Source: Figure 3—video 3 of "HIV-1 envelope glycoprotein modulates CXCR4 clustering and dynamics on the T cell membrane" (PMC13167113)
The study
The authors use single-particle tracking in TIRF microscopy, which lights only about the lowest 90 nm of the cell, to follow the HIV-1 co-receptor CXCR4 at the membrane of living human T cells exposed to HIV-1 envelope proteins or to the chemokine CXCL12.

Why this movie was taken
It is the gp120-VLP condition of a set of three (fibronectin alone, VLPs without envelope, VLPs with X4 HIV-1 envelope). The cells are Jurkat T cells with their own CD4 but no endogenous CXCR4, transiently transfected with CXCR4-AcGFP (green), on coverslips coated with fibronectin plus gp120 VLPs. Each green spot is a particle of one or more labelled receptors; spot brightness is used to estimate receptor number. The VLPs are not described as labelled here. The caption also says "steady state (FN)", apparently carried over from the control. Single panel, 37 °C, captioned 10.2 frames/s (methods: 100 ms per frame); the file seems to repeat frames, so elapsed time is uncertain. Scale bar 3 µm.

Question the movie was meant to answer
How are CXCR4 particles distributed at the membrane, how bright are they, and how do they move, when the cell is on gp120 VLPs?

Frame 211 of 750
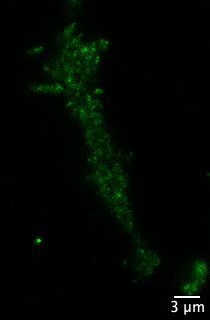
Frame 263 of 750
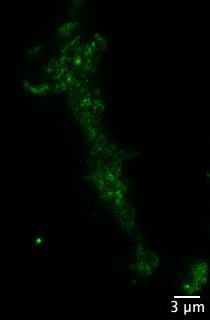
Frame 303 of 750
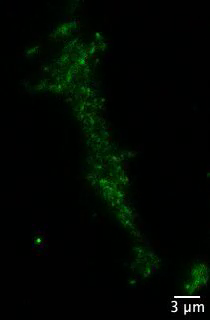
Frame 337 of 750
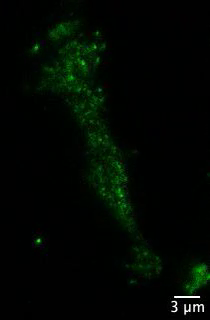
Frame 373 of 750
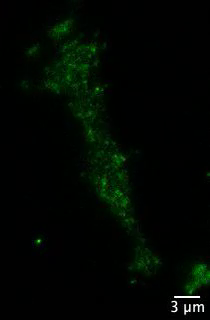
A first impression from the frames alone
CXCR4 returns again and again to one margin site at the notch. Seen: a bright spot stands at nearly the same place (within about 0.3 µm by eye) in frames 211, 236, 337, 342, 364, 373, 385 and 407, weakly at 214, 257 and 263, and again at about 663–669. It is unclear or absent at 300–321, 415 and 684. My notes treated the 373–407 and 658–669 spots as separate brief events. Together they look like one address refilled over about 45 s. At 373–385 a tiny extension points outward from it. Inference: a fixed capture point would act this way. It could be a VLP at the cell edge, the root of a small lateral process, or an actin or curvature trap at a concave edge. Return to one place fits random clustering poorly.

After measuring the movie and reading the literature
Receptor spot flickers at one cell-edge corner
A bright patch of the HIV co-receptor CXCR4 does reappear at one corner of this T cell's edge, but many other edge places in this cell and in five other filmed cells do the same, including cells without virus-like particles, so it is not evidence that a particle captures the receptor.

This elongated T cell has a broad end joined to a narrower waist. At the corner where they meet, a compact CXCR4 spot comes and goes. I see it at nearly all the frames named from 211 to 407, and at two brighter moments the reader missed, near 177 and 479. It is bright in 64 of 375 kept frames and in none of the first 85. Thirty fitted positions scatter by 163 by 109 nm, within the stated 0.3 um, though picking them in a box makes this optimistic. Two details fail: the 661-677 spot is a wider patch 0.49 um away, and the site is dark at 245-331. The span is probably 32 s, because 500 camera frames appear stretched to 750.

The reader argued that returning to one address is unusual. It is not: the notch ranks 8th of 31 or 12th of 45 separated recurrent margin sites in this same cell, depending on contrast. All 5 of 5 other movies have such sites, including 3 of 3 cells without gp120. A planted site was recovered. Nor does the notch exceed the maximum of a jittered null, 16 visits against 18.62. One cell per movie cannot exclude a modest effect of gp120.

The cause is untested, since neither membrane, actin nor particles are labelled. My leading account, now about 55%, is a small structure carried by the cell edge. The spot follows the independently measured waist edge (r = 0.71, 30 appearances, serially dependent), which a particle fixed to the glass would not do, and it appears when the margin is remodelled. Published T-cell microvillus tips in TIRF scatter by 131 nm on average and flicker too, and topography can imitate clusters.

One measurement went against simple up-and-down movement. Farther out, where spill-over is limited, the surround barely brightens with the spot: 1.12-fold against 2.46-fold, and its correlation of 0.25 is lower than at about 92% of 241 margin places. A tip below the resolution limit could still do this, but so could receptors gathering at an actin or curvature trap, which I raise to 20%. Substrate-fixed particle capture falls to about 8%.

The paper's plots for this experiment give diffusion, cluster size, intensity and motion class; I found no recurrence map. What is left beyond the known tip behaviour is only that CXCR4 shows recurrent margin sites in these six movies.

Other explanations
(1) Actin or curvature trap gathering CXCR4, about 20% (raised): fits a spot that brightens without its surround; no actin marker, and hot sites ring the margin rather than concave edges only (by eye). (2) Chance passage of mobile particles, about 12% (raised): in the jittered null the 99th percentile of visits is 13.75 against 17 observed, but the notch has 16 and the null maximum averages 18.62, so this site alone does not exceed chance. The null also spreads spots over shape features. (3) Substrate-fixed VLP at the edge, about 8%: a fixed address fits and the coating is densely dotted; but the spot follows the edge (r = 0.71), the late patch is 0.49 um off, and 3 of 3 cells without gp120 opened (two FN, one Env(-) VLP) also have such sites. VLPs are not visible, so there is no direct test. (4) Compression or display artefact, about 3%: many fits are 1.5-2.5 px wide, but some are much wider or narrower, and some events last one kept frame.

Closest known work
Nearest: PMC4361759 (opened): TIRF of membrane-labelled T cells; contact spots interpreted as microvillus tips, about 0.4 um, lasting under 1 s to over 1 min, little lateral movement, brightness fluctuating. Same: steady lateral address and seconds-scale flicker. Differs: membrane dye, initial contacts, no CXCR4 or VLPs. What is left as new: only that CXCR4-AcGFP shows it at margins of 6 of 6 opened movies. PMC11217499 (opened): topography, including protrusions touching the coverslip in TIRF, can look like clusters; HT29, TfR and CD59. PMC10065798 (opened): confined Siglec-1 near the edge of mature dendritic cells, formin dependent. PMC7835772 (opened): CD4 clusters grow at HIV binding sites; no recurrence found in passages read. PMC11383527, PMC9315926 (not opened): CXCR4 nanoclustering.

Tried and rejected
First margin analysis, 4 px band, mostly excluded the notch; repeated with a 9 px band. Near-ring correlation (0.52) no longer counted as support: spill-over, and the wider ring gives 0.25, below most margin places. Jittered null is exceeded at the 99th percentile in most movies (equal in the first FN, 21 against 20.8), but not by the notch. Bead flicker did not reveal frame repeats; period-3 correlation did. Site counts were not used as a condition effect: one cell per movie, unequal size and brightness.

